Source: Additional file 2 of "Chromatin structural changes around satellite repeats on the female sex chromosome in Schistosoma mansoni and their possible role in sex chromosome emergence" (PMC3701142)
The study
The authors compare DNA sequence, repeat transcription and histone marks between male (ZZ) and female (ZW) parasites and between life-cycle stages. In one experiment they treat adult worms in vitro with trichostatin A (TSA), an inhibitor of histone deacetylases, to test how histone acetylation relates to transcription of repeats on the W chromosome.

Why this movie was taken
It documents worm behaviour during drug treatment. Adults were recovered from hamsters by portal perfusion and kept ten per 250 µl RPMI medium with TSA (in ethanol) at 2 to 200 µM; according to the caption, this movie is 100 µM, filmed after 5 hours of treatment. A companion movie shows mock-treated worms (ethanol only). Filming was with a conventional camera on a stereomicroscope; there are no fluorescent markers. Single panel with one worm in view; the paper does not state its sex. No clock or scale bar; frame interval not given. File numbers cited in the text do not match the captions, so identification rests on the caption.

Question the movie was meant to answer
What are the posture and movement of adult worms after 5 hours in 100 µM TSA?

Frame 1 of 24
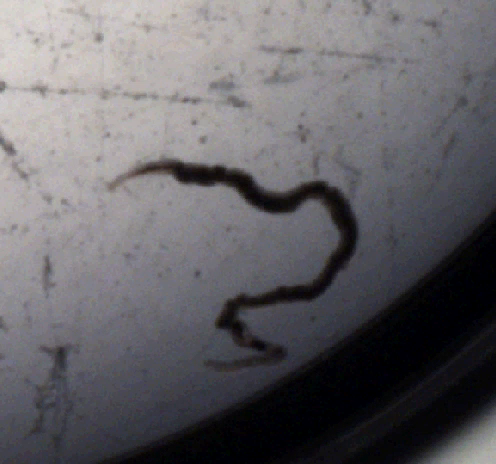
The system is an adult *Schistosoma mansoni*, a blood fluke that moves by working muscle against a soft, fluid-filled body. Beneath its syncytial tegument lie circular, longitudinal and diagonal muscle fibres: circular contraction thins and lengthens the worm, and longitudinal contraction shortens it or, on one side, bends it. Paired cerebral ganglia and nerve cords coordinate this, with serotonin known to be excitatory [PMC3894222]. TSA blocks histone deacetylases; in adult worms, 1 µM for 24 hours raised H3K9 and H3K14 acetylation [PMC5404884], so transcription may shift, including perhaps that of the W-chromosome repeats. The movie asks what five hours at 100 µM does to the behaviour of the whole animal.

This worm is probably female, judging from its thread-like body and dark interior; in females, the blood-fed gut holds haemozoin and the vitelline glands add further opacity. The vitellarium fills the posterior two-thirds of a mature female [PMC4917872]. The end where the dark content breaks into patches and gives way to a pale, slender piece is therefore probably the head end, and the tapered tip on the solidly dark trunk is probably the tail.

The worm is extended in broad curves, with tight folds near the patchy end, so it is neither fully contracted nor tightly coiled. These bends could be active contraction or a slack resting posture. One frame cannot show motility, viability or a drug effect.

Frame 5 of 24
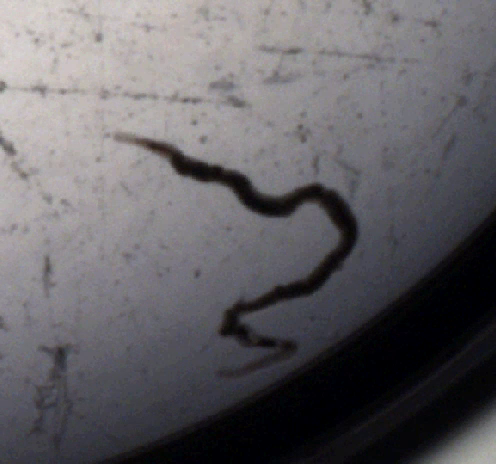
The worm is alive and its neuromuscular system still works. The tapered tip without dark content, the probable tail, swings from curving toward the trunk, through nearly straight, to pointing away from it, while the adjoining trunk tilts slightly and the broad mid-body bends hold almost still. The marks on the dish do not move, so drift of the whole animal cannot explain this. Longitudinal fibres on one flank probably shorten as the opposite flank relaxes, with body fluid and parenchyma transmitting the bend. The tail also measures about a tenth shorter along its curve, so some fibres may be shortening on both flanks, though tilt could contribute.

The patchy end also shifts: its pale terminal piece tilts with the segment it folds from, either by its own contraction or partly pulled by the neighbouring trunk. No constriction visibly travels along the body and the worm does not crawl, so activity in this interval is greatest at the ends. The fourth frame repeats the third, so that halt is not a pause by the worm. Five hours of TSA has not paralysed this worm; whether it slows it requires the mock-treated comparison.

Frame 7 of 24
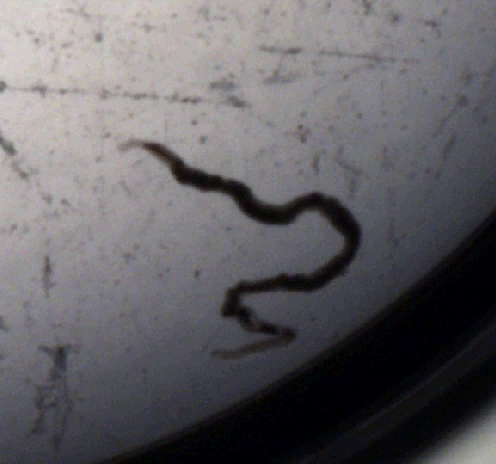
The worm now bends its mid-body as well as its ends. The two limbs of its broad main curve draw toward each other while the dish marks stay fixed: the limb leading to the patchy end swings toward the opposite limb, and a sharper bend forms where it leaves the curve. The gap between the limbs narrows by about a quarter. The likely cause is shortening of longitudinal fibres on the inner flank. The folded patchy end rides along with its folds largely kept, so much of its displacement is probably passive.

The tapered tip first straightens and swings away from the trunk, then hooks back the other way, with the new bend set close to the tip. Such a quick reversal suggests that opposing flanks can still alternate in contraction. The tail is also about a tenth shorter at the moment it straightens and recovers part of that length as it hooks, so shortening and bending need not go together. The trunk shows no clear travelling constriction, so the worm changes posture without evident crawling. Local bending clearly persists in TSA, but any slowing cannot be judged here.

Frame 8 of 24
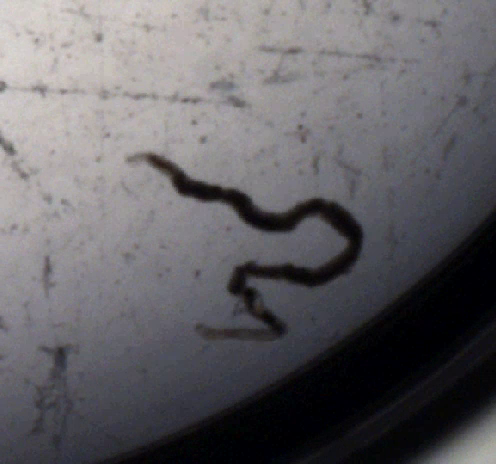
The worm keeps tightening its main mid-body curve: its two limbs draw closer, their gap shrinking by almost a third in one frame, probably because longitudinal fibres on the inner flank shorten further. The limb beyond the curve, toward the tapered tip, shifts largely as one piece with its small bends and the hooked tip preserved, so the bend probably carries it. The tail itself also contracts, becoming about a tenth shorter and stouter, and its tip draws back toward the dark gut content. Shortening with widening fits longitudinal fibres acting on both flanks.

The patchy end rotates and its middle segment steepens. The pale terminal piece straightens, looks slightly broader and ends bluntly with a small knob. Since it widens without shortening, simple longitudinal contraction does not explain it; a roll showing a flatter face, muscle relaxation or a focus change could. The blunt end and patchy gut fit a female's head, with the knob probably a sucker, although no sucker opening is resolved. The faint specks beside the fold lie where the body was, so they are probably uncovered dish marks, not gut contents being expelled.

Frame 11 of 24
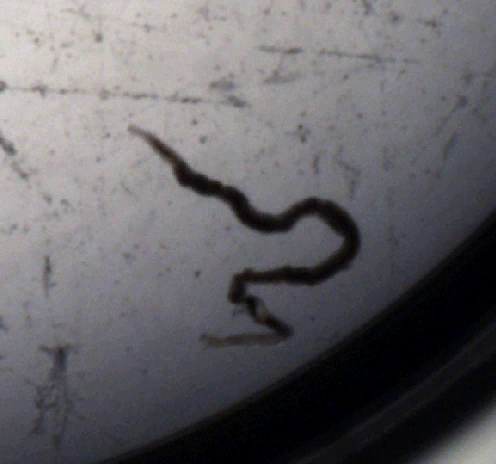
The worm now extends its tapered end, which unhooks, swings outward and becomes about a seventh longer and thinner beyond the dark trunk. Lengthening with narrowing fits circular muscle squeezing a nearly constant-volume body while the longitudinal fibres relax, so this is probably more than a one-sided bend, though a tip previously tilted out of view could contribute. It reverses the shortening just seen. The dark gut content keeps about the same distance from the thick trunk, so most of the added length lies in the pale part nearer the tip. The adjoining trunk pivots with it. Since this end is probably the tail, the reach is more likely body stretching than a head searching.

The mid-body curve has stopped tightening: the limb leading to the patchy end swings slightly away from its opposite limb, probably as inner-flank fibres relax. The folded end is carried along, and its pale terminal piece keeps its new width. The specks stay put as the fold moves over them, strengthening their reading as dish marks. The worm still alternates contraction and relaxation without evident crawling.

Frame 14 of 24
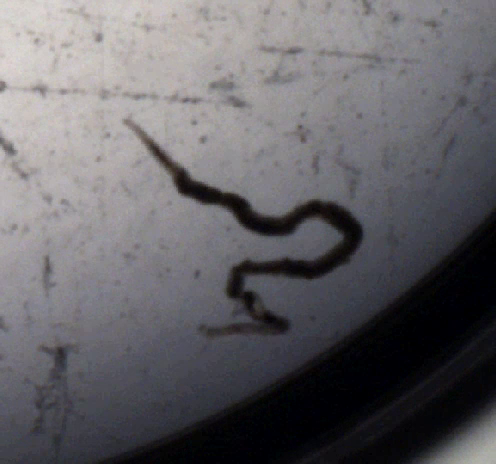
The worm keeps extending its tapered end while this end still bends from side to side. The tip swings away from the trunk's line, reverses with a slight hook near its end, then swings back and straightens. By the end the slender part beyond the thick trunk is about a fifth longer, and thinner, although its base has barely moved. This supports circular contraction with longitudinal relaxation, though some tilt remains possible. It lengthens in every frame, through both swings, so the extension does not depend on which way the end bends. The reversals suggest that longitudinal fibres on opposing flanks act in turn while the end stays elongated.

The mid-body curve tightens again, so its earlier loosening was brief. The limb leading to the patchy end moves toward its opposite limb and the outer turn sharpens, probably as inner-flank fibres shorten. The patchy end follows with its folds and the width of its pale terminal piece nearly unchanged, so it is mostly carried. The worm still shows no crawling.

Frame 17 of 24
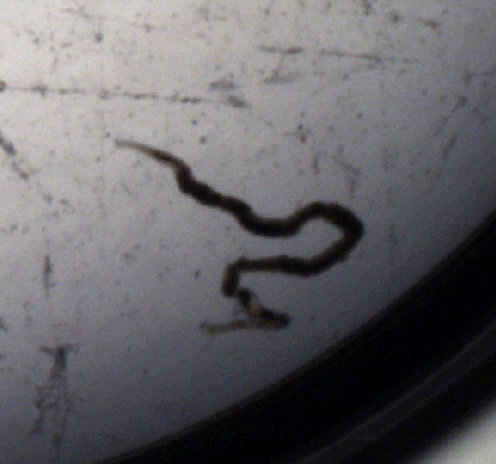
The worm throws its tapered end into a strong bend, then partly undoes it. The end first stays straight and reaches slightly farther, its longest so far, then arches quickly so that its tip curves over to the opposite side, and finally begins to unbend while a kink remains near its base. As it arches it also loses about a sixth of its length and then regains part of it. One flank's longitudinal fibres probably shorten strongly to make the arch, with some shortening of the whole end, although tilt and the sharp kink could exaggerate the loss.

The base of this end looks darker and thicker because the stretch beside the thick trunk shortens and kinks. The dark gut content does not advance toward the tip, so nothing here shows gut fluid being pumped along.

The mid-body curve tightens only slightly. At the patchy end, the pale terminal piece draws closer to the segment it folds from, perhaps by contraction at the fold. TSA has not abolished rapid local bending, but the worm still does not crawl.

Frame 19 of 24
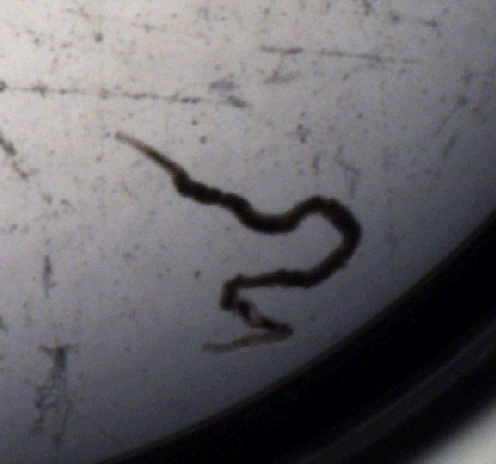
The worm relaxes its main curve and straightens its tapered end. The limb leading to the patchy end swings steadily away from its opposite limb while the outer turn stays nearly in place, so inner-flank longitudinal fibres are probably letting go, perhaps helped by shortening on the outer flank. This reverses the recent tightening, the second such release seen after frame 11.

The tapered end loses its arch and most of the kink near its base, keeping about the same length, as expected if its flanks return to balanced tension. The stretch next to the trunk lengthens a little and so looks slimmer and paler, while the dark gut content keeps nearly the same place relative to the tip. Unkinking is enough to explain this without movement of gut fluid.

At the patchy end, the fold opens as the pale terminal piece swings away from its neighbouring segment. That is more than passive carriage, so fibres at the fold probably relax too. Bending therefore remains reversible in TSA, still without crawling.

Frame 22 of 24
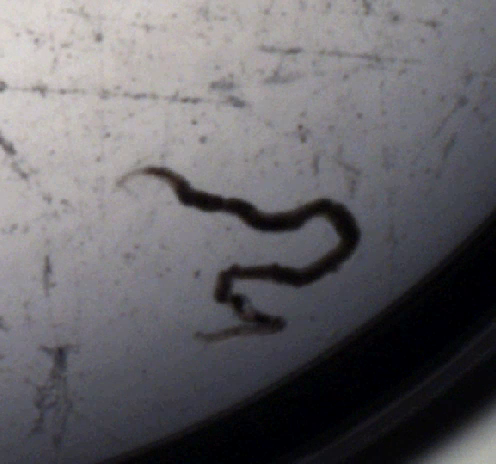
The worm re-bends both its tapered end and its mid-body. The apparent stillness at the start is probably a repeated camera frame and says nothing about the worm. The tapered end first curves gently, then arches sharply so the tip points back toward the side where the patchy end lies. Along its curve it shortens only slightly, so longitudinal fibres on the inner flank probably shorten while the outer flank lengthens. The dark gut content keeps about the same distance from the tip, so this bend does not visibly move gut fluid. The tip fades as it moves, so blur or tilt could exaggerate its thinning.

The limb leading to the patchy end swings back toward its opposite limb, so the last release was again temporary. Just beyond the turn, a smaller trunk bend flattens slightly. The patchy end shifts with its limb and its fold narrows a little, so it is mostly carried. Under TSA the worm still repeats bend and release without crawling.

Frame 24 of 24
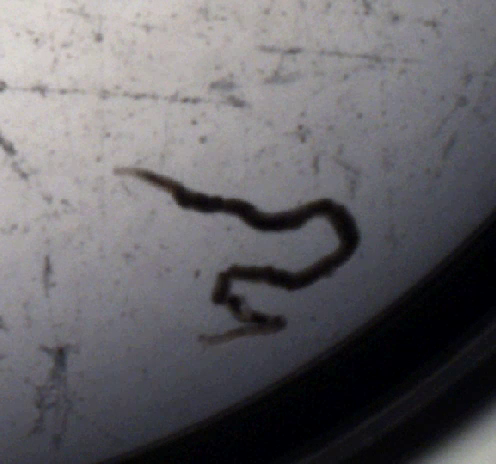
The worm releases the strong bend at its tapered end and contracts that end at the same time. The arch first flattens while the tip stays hooked, and the end becomes about a sixth shorter and clearly stouter, with its tip drawn back close to the dark gut content. The tip then swings outward until the end is nearly straight, and the end regains more than half the lost length. The shortening with widening fits longitudinal fibres contracting on both flanks, followed by relaxation and circular squeezing. The dark content holds its distance from the thick trunk throughout, so its changing distance from the tip comes from the tip retracting and extending rather than from gut fluid surging.

The limb leading to the patchy end first swings away from its opposite limb, then most of the way back, carrying the folded end with it. The main curve therefore loosens and tightens once more within these frames.

Overall, after five hours in 100 µM TSA this worm lies extended in curves, bends, shortens and lengthens locally, and does not crawl. Its muscle and motor control are working, but the movie cannot show whether they are impaired or whether histone acetylation has changed.

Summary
An adult schistosome moves by setting circular, longitudinal and diagonal muscle against a soft, fluid-filled body under neural control. This worm, probably female from its thread-like, dark-filled body, lies extended in curves throughout. The vitellarium fills the posterior two-thirds of a mature female [PMC4917872], so the pale, patchy, knobbed end is probably the head and the active tapered end the tail. No clock or frame interval is given, and a few frames are repeats, so times are frame numbers.

The tapered end is most active, and it changes length as well as bending. It swings early (frames 1–5), hooks (5–8) and shortens by about a quarter to frame 8. It then lengthens by almost half to frame 15, thinning as it does so, as expected if circular fibres squeeze while longitudinal fibres relax. It arches at 16, straightens by 19 and arches again by 22. It contracts to a short, stout form at 23 and partly re-extends by 24.

The main mid-body curve tightens to frame 8, loosens slightly by 11, tightens again to 17, releases by 19, tightens by 22, loosens at 23 and tightens again at 24. The patchy end is mostly carried along, although its fold opens and closes somewhat. The worm changes posture repeatedly without visibly crawling.

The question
The movie answers clearly for this individual, but only partly for adult worms in general. After five hours in 100 µM TSA, this worm is alive, extended rather than tightly coiled, and able to bend, shorten and lengthen locally. Frames 8 and 15 show the shortest and longest tail, and frames 16–24 show two strong bends of this end being undone. Its outer turn stays in nearly the same place, so it does not travel during the clip.

This rules out complete paralysis. In the ten-frame mock-treated clip, a similar worm also lies extended and does not crawl. Its tail tip shifts by about one body width, against about three here, and its head end is gently curved rather than sharply folded. The treated worm therefore shows no obvious loss of movement, but with one worm each and unknown frame intervals neither slowing nor stimulation can be judged. Acetylation is not visible.

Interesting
The front of the dark gut content comes closest to the tail tip when the tail is shortest (frames 8–10 and 23) and lies farthest when it is long (15–21), while its distance from the thick trunk changes much less. The pale tip probably retracts and extends as the gut stays in place; bending alone does not shift the pigment. I have good confidence in the association and moderate confidence in the cause, since tilt also shortens an outline. Simultaneous side and top views, with a fluorescent tracer fed to the worm, would test it.

Movement is regional: the tail reverses and changes length often, while the sharp folds near the head end persist from frame 1 to 24. The mock-treated worm is not folded this way. This could reflect chance posture, normal regional motor control, adhesion or a local TSA effect. I am confident of the pattern, not the cause. Timed body-curvature tracking of many worms in TSA and ethanol, followed by washout, would test it.

Neither worm gains ground, so the lack of crawling is not by itself evidence of a drug effect. Sucker attachment may be weak, or a lone female may simply crawl little. Scoring sucker attachment and displacement in sexed, paired and unpaired worms across doses would help.

